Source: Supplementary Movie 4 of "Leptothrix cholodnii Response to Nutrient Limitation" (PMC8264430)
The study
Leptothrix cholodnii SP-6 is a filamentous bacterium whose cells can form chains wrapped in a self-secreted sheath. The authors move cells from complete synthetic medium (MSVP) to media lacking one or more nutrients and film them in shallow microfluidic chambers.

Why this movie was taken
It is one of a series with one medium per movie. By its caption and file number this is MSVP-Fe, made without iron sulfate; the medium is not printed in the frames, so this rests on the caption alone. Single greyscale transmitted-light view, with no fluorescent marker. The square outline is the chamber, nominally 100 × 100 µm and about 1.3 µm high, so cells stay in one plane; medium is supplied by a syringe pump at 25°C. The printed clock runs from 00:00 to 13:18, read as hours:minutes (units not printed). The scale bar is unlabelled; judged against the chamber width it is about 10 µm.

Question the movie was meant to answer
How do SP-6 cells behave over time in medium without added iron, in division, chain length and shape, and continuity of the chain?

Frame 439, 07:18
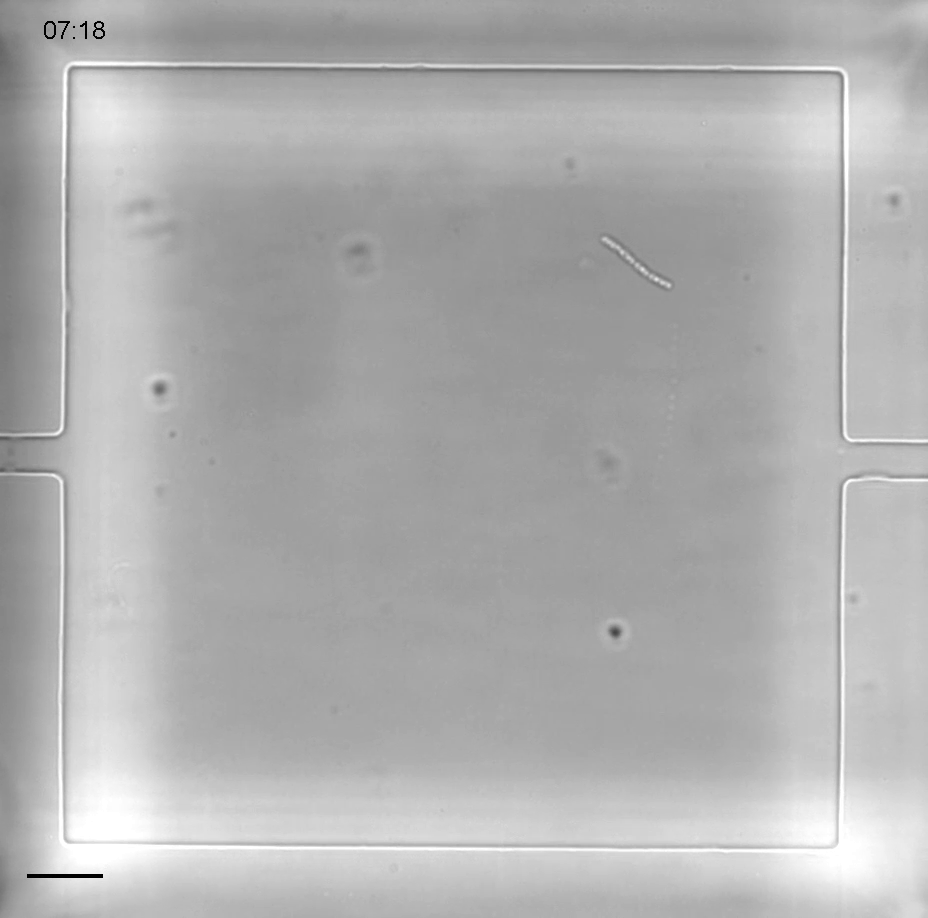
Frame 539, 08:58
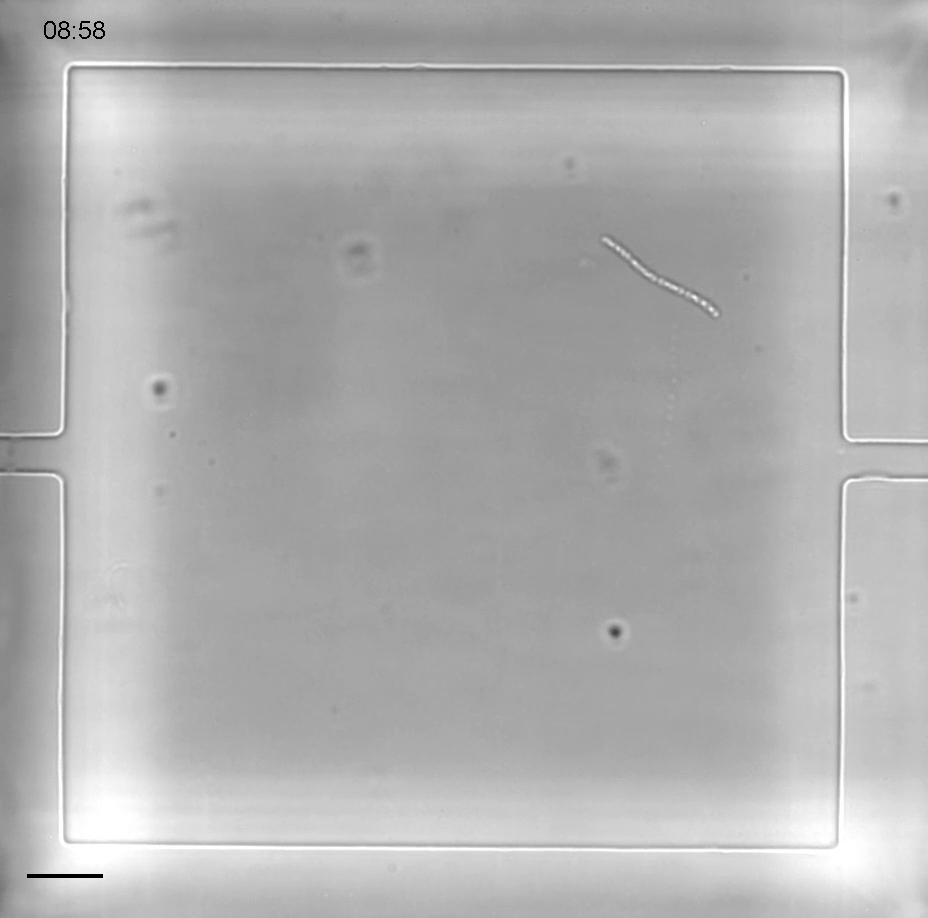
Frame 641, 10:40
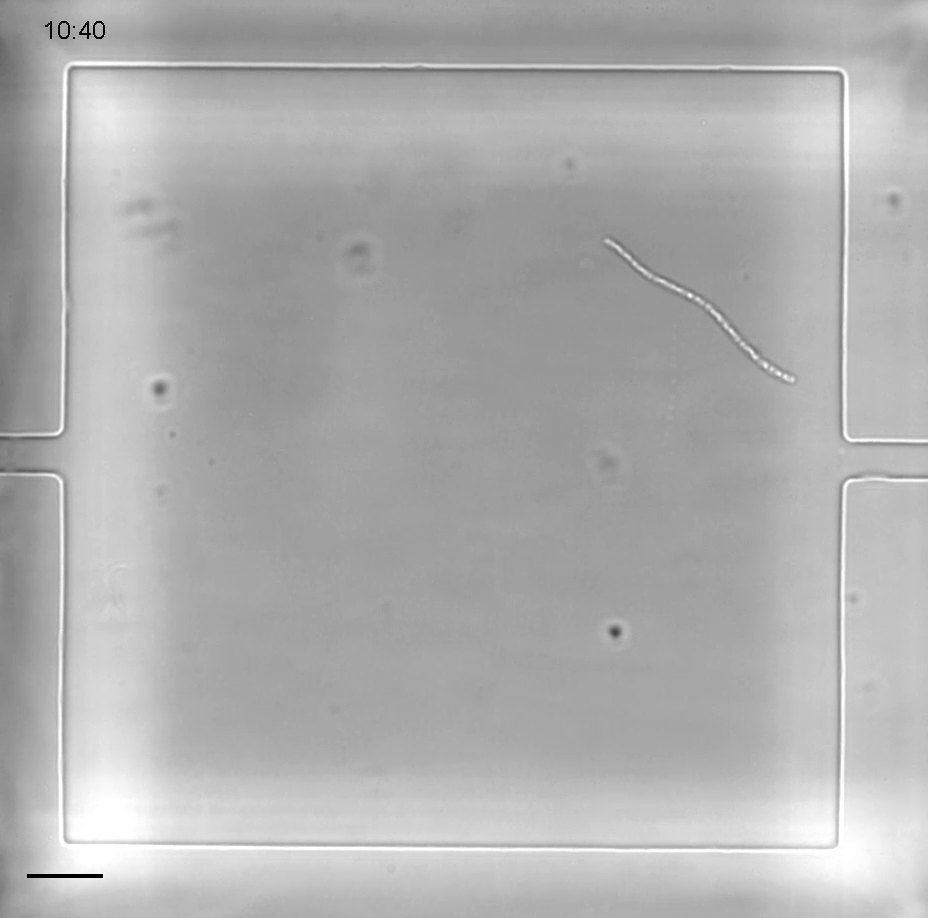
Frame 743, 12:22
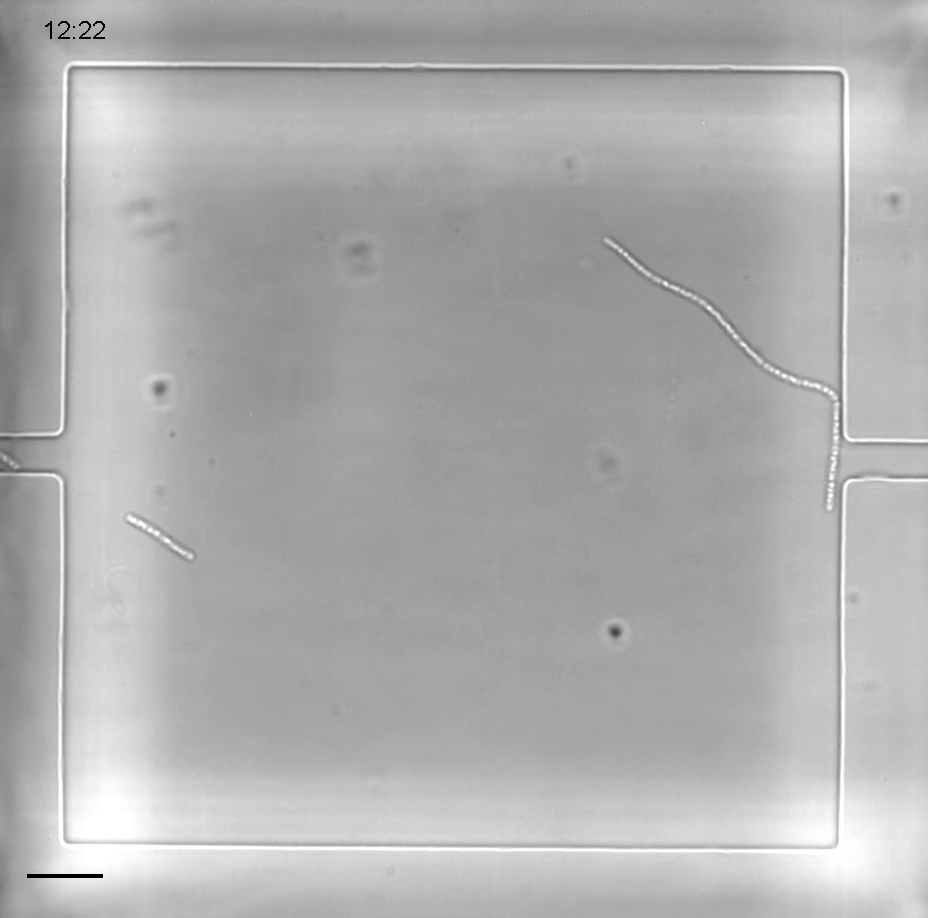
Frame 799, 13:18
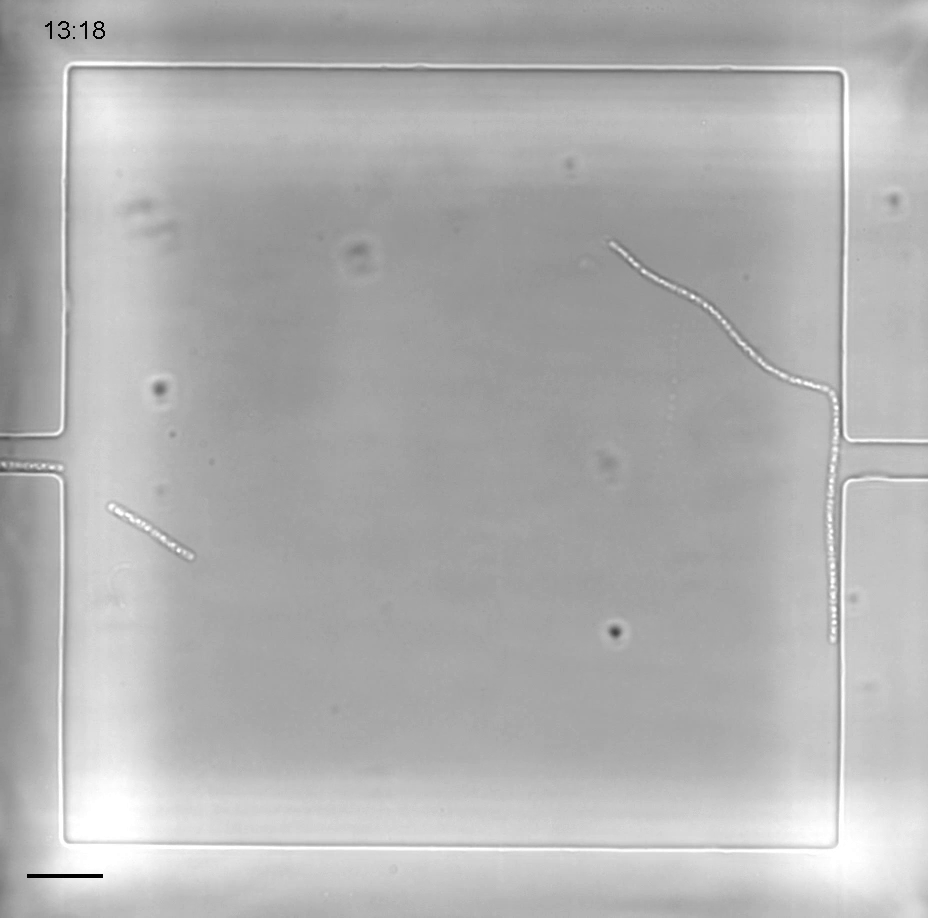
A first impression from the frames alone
Cells file along a fixed, gently wavy track that the advancing end laid down earlier. Seen: the filament's heading alternates between steeper and shallower stretches. Bends formed while it was short, including one about 8 µm from the old pole, stay put in the chamber while the first septum is carried past them. Growth throughout the chain means the cells must slide forward, yet the shape does not straighten or sweep sideways. Inference: the advancing end may lay a surface-bound sheath or nanofibril track, and later cells move through it like a train on rails. A continuous adhesive groove, or drag in the shallow chamber, could give the same result. The wavy heading would then record how the tip steered.

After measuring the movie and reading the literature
Growing bacterial chain slides along a fixed track
In the one sheathed bacterial chain measured closely, the bends stayed fixed in the chamber to about 0.03 µm while its cells slid through them, sometimes backwards, as expected from the surface-attached track that the source paper already describes.

What could not be tested comes first. No label shows sheath or flow in this movie, no sheathless mutant was filmed, and I could not open the supplementary images, including the MSVP-Fe sheath label (legends only). One control also speaks against a track being required: the calcium-starved filament held its line until it hit the wall.

Leptothrix cells divide all along a chain, so a chain held at one end must push its own cells forward. The reader saw a wavy filament whose bends stayed put while cells passed through. In the one filament measured closely, the pixels bear this out. Specks show a steady stage. From half a micrometre behind the tip to 33 µm back, the filament departs sideways from its final course by 0.20-0.26 px RMS, about 0.03 µm. Septa and granules slide through the stationary bends, faster the farther they are from the old pole. Curvature shifts by only 0-4 px between epochs. The bends belong to the chamber, not to particular cells. Some skeleton points, 1.4-7.6%, do lie more than 3 px off the last frame, probably where the old pole withdrew.

From about frame 561 the chain moves in jerks, and after frame 671 it shuttles as a unit, velocities correlating at 0.95-0.99. Even the supposedly anchored old pole travels about 1.4 µm, yet the course does not shift. A faint cup remains in its vacated place, in four averaged frames from two episodes. Flow pulses, wall recoil and motility all remain open.

Elsewhere, filaments hold their lines in 3 of 3 normal-medium movies, pooled per movie. Sliding past bends was not measured there. In calcium-free medium, one wall-struck filament sweeps sideways, with about half its skeleton displaced between sampled frames. Drag alone could therefore keep a shape still before impact, and a tubular sheath cannot be told from a simple adhesive groove. Tip 'steering' is untested. I put a tip-laid, surface-held exopolymer track at about 65%.

It is not a new idea. The source paper says the tip cell creates an EPS track that trailing cells follow in carbon-, nitrogen-, phosphorus- and vitamin-limited filaments, and that filaments in full medium keep their shape after impact through attachment to floor and ceiling, citing a 2020 paper I could not find. Fig 2F shows labelled sheath across gaps. What is left is one measured case and its shuttling. Separately, this filament lengthens 6.3-fold by 10:00, whereas Fig 1 plots about 1.2-fold for MSVP-Fe.

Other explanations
1) Lateral drag or friction in the 1.3 µm chamber, with no deposited track (about 20%). For: the MSVP-Ca filament held its line before impact. Against: similar confinement did not stop its sideways sweep under end load (n=1), and the main filament did not sweep while shuttling. Not excluded before wall contact.
2) Adhesive groove or conditioning film rather than a tubular sheath (about 15%). Not separable here; the residue fits either.
3) Bends belonging to particular cells. Not supported: curvature shifts by 0-4 px while material moves through.
4) Stage drift or repeated frames. Not supported: specks stable while granules move.
5) For the shuttling only: flow pulses, wall or channel push and release, motility. Untested. The newcomer filament's growing end moved only 2.4 px (detrended), correlated -0.72 with the old pole in one short smooth series: inconclusive. Jerks began before wall contact, so the wall is not the sole cause.

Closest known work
Nearest opened: PMC8264430 (source). Same: tip-laid EPS track, trailing cells follow, surface-supported fixed shape. Differs: stated for gapped filaments and MSVP collisions, without displacement measurements. Left as new: the measured fixity with sliding in one densely filled chain, and its shuttling.
Kunoh et al. 2020, cited there for floor/ceiling attachment: not found in the open searches, so it may already contain both.
PMC5037351 (opened by keyword): OUMS1 sheath elongation; cites L. cholodnii dividing at any position with elongation at the terminus. Differs: no fixed-bend or sliding measurement in the passages read.
PMC4888753 (opened by keyword): Leptothrix-like cells leave an iron-oxide sheath behind at the leading edge. Differs: mostly emptied, mineralised sheaths.
PMC6274349 (not opened): E. coli filaments in channels of varied adhesion.

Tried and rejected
First drift script failed on a library argument; replaced by speck centroids. The first cross-movie skeleton test included the static bottom wall; only the repeat without it is used. Counter-results kept: MSVP-K frames 100-118 mean 0.91 px and MSVP-Na frames 35-118 mean 0.95 px with 6.9% beyond 3 px; whole-frame MSVP-Ca offsets are only 0.8-1.7 px on average, so the Ca loss is local to the wall-struck filament and mixes in fragmentation. MSVP-C was too broken up for the skeleton test. The newcomer's lower end was badly segmented (45 px range), so synchrony there is unusable. Old-pole tracking elsewhere is coarse, with 5-min sampling and one clear tracking glitch, so it cannot test shuttling.

